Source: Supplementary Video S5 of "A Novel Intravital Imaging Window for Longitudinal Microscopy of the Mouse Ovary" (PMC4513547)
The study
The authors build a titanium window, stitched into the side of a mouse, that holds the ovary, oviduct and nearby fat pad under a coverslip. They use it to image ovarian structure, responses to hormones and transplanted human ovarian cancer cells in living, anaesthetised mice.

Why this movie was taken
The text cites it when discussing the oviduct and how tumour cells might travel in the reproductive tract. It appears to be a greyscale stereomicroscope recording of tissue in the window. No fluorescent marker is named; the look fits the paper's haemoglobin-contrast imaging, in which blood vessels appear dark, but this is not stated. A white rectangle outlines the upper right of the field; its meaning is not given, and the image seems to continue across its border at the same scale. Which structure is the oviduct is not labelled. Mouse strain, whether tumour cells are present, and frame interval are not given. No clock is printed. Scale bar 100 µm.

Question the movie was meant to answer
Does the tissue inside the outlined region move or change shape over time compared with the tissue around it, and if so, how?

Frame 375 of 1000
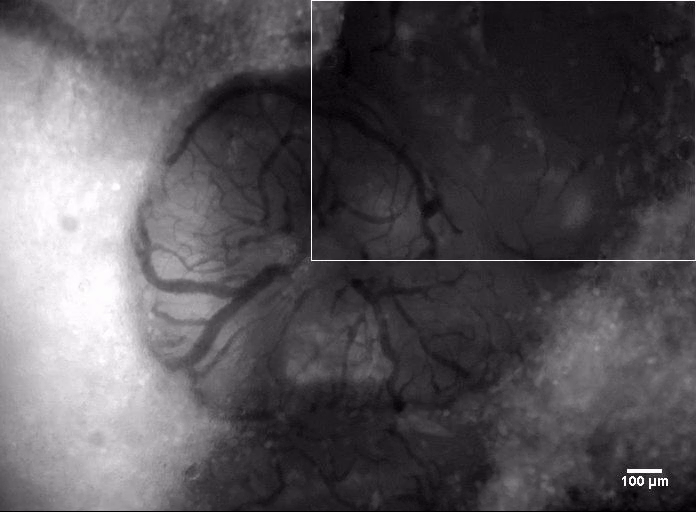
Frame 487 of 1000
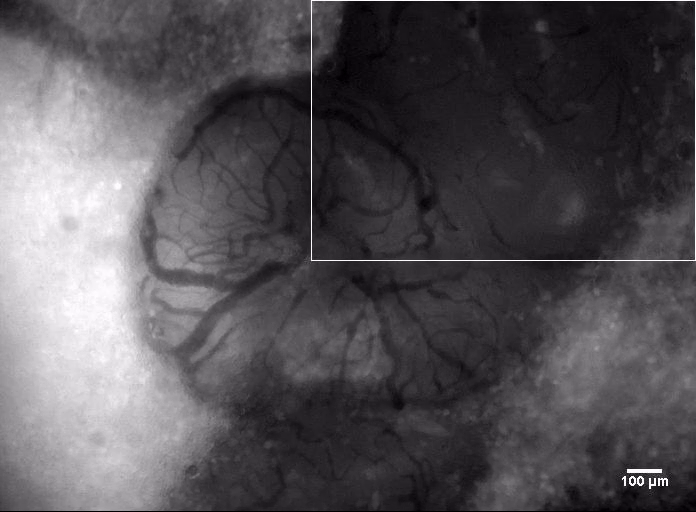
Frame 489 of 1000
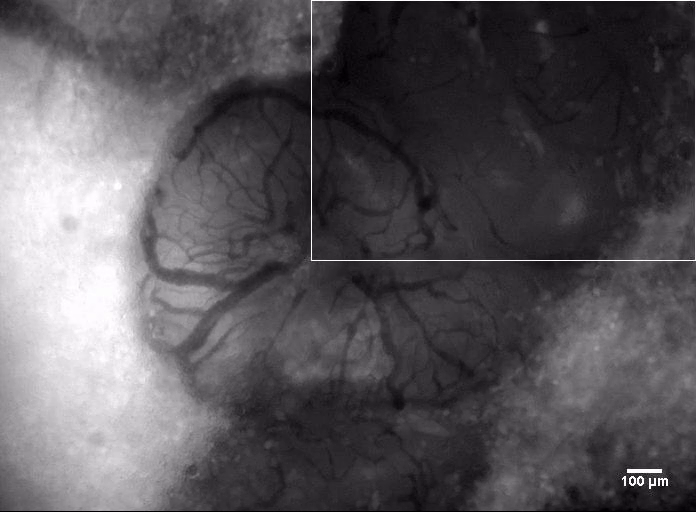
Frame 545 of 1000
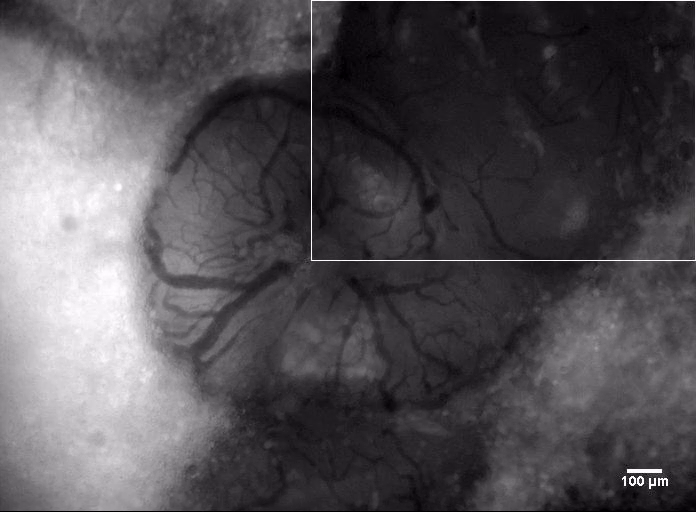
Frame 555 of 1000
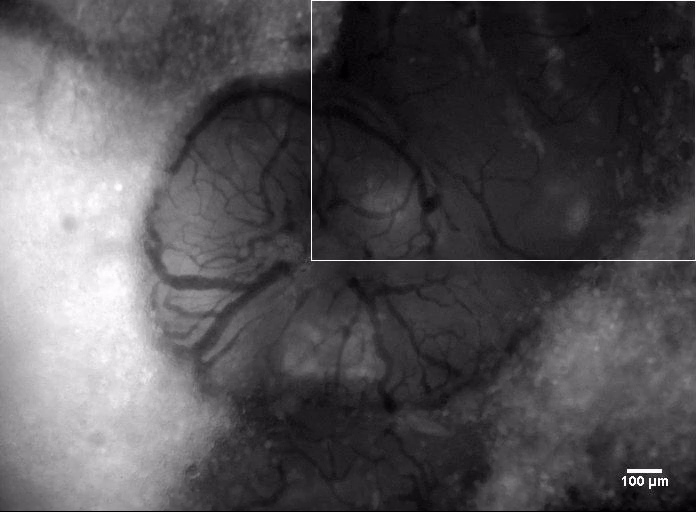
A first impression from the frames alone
The outer loop and middle tube may exchange contents through a hairpin bend out of view. Seen: the outer loop clears at about 253-267, and a train enters the middle tube from the field edge at about 283. The train leaves by the same edge by about 400, and a body then enters the outer loop from that edge after roughly frame 410. The middle tube loses a patch at that edge after 530 and small bodies until about 600; the outer-loop body advances about 75 µm during 557-641. Small bodies leave the middle tube at 695-722, and the outer loop is driven away from that edge near 775. Inference: the two tubes are neighbouring turns of one oviduct, and a fluid column is shuttled around a bend between them. Chance timing is possible, the direction of the 253-267 sweep is not established, and the lags vary.

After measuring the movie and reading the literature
Two oviduct turns may pass contents between them
In one movie of a live mouse, clumps in two stretches of the coiled egg tube moved in opposite directions together in three bouts, as if fluid were pushed round an unseen bend, but five of ten bouts in one stretch had no visible match in the other.

Two limits come first. The proposed bend lies outside the picture, so the join between the tubes cannot be tested here. And over the whole movie the timing match is no better than chance would often give: 18% of time-shifted comparisons score as well.

The oviduct is a coiled muscular tube. In this single movie, clumps that the authors call tumour cells move inside several turns. The motion is real: clumps travel over 130 pixels (more than 370 µm) past walls that move a few pixels, in a field that is otherwise nearly still.

Material leaves the outer loop by the top edge at about 265, which settles the direction the first reader left open. A train enters the middle tube by the same edge at 275-283, turns round at 363 and leaves by 405. The outer loop then refills from that edge.

The best evidence for exchange is frames 528-700. In three bouts the outer loop moves inward while the middle tube empties outward, with starts together, a shared pause at 550-558 and a shared rest at 605-670. Tracked speeds correlate at -0.80, with best lags of 0 to 4 frames. This stretch was chosen after seeing the plots, and the samples are not independent.

Several measurements go the other way. Of ten outer-loop bouts, three have a same-time partner in the middle tube, two have only a delayed one and five have none visible. Of five middle-tube bouts, three match at once. The middle tube keeps emptying at 702-722 after the outer loop has stopped. The automatic measure gave 42 opposite and no same-direction frames, but pairs involving the inner coil also lean opposite (62 to 21 and 47 to 31), so it does not single out these two tubes. The outer-inner pair reaches -0.81 at an arbitrary lag. Opposite motion would also follow if the tubes joined at their other ends.

The source paper describes one-way pumping and its stills follow one direction. To-and-fro movement in the mouse oviduct is already known from ink in vivo, beads in an explant and a review. Han 2025, perhaps the closest, could not be opened.

My judgement: reversal is real and a known kind of behaviour. Intermittent exchange between two turns of one tube is somewhat more likely than not. Dye in the lumen or a wider view would decide it.

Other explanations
1. Chance overlap of independently contracting segments, ~20%. For: few bouts; whole-movie test not significant; outer-inner reaches rho -0.81 at an arbitrary lag. Against: starts, pause, decay and rest agree closely over 528-700.
2. One tube joined elsewhere (far ends or a longer hidden route), ~17%. For: opposite motion fits either end. Against: clumps leave and appear through the same edge within 10-50 frames, in an order that fits a bend there.
3. A shared outside squeeze, ~7%. For: whole-frame jumps near 555 and 741-745. Against: bouts last tens of frames while the field barely moves.
4. Wall motion or focus, ~1%. Against: clumps travel >130 px past vessels shifting a few px.

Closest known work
Nearest opened: PMC13128679 (Hino 2025, passages): ink in the living mouse lower and middle isthmus moves to and fro before steady flow to the ovary. Same: shuttling in vivo. Left as new: a possible timed exchange between two turns, seen in 3 same-time bouts of one movie, with clumps called tumour cells.
PMC7902839 (Bianchi 2021, passages): beads in an Adgrd1-mutant oviduct explant move back and forth by contraction; differs in being ex vivo, with no two-turn comparison found.
PMC13505511 (review, passages): back-and-forth luminal motion from peristalsis in several species.
PMC4538602 (passages): in vivo oviduct cilia imaging; no comparable shuttling found.
PMC4513547 (source, passages): same movie, one-way account.
Not opened: PMC12339303 (Han 2025, leaky peristaltic pump in vivo), not in the open collection; it may hold the closest match.

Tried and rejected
- Constant coupling over the whole movie: rejected; 5 of 10 outer bouts have no visible match and 18% of time shifts score as well.
- Inner coil as a clean negative control: only partly; positive correlation at zero lag, but its automatic sign counts also lean opposite (62/21) and it reaches -0.81 at another lag.
- Brightness exchange: outer falls as middle rises (peak ~2,400 near 363), outer later rises to ~1,800. Depth and baseline affect it; not used as proof.
- Slow drift of a bright middle-tube feature (s~20 to 50, 100-265) as inflow: lumen and wall cannot be told apart.
- Matching clumps by shape across the hidden stretch: not attempted.

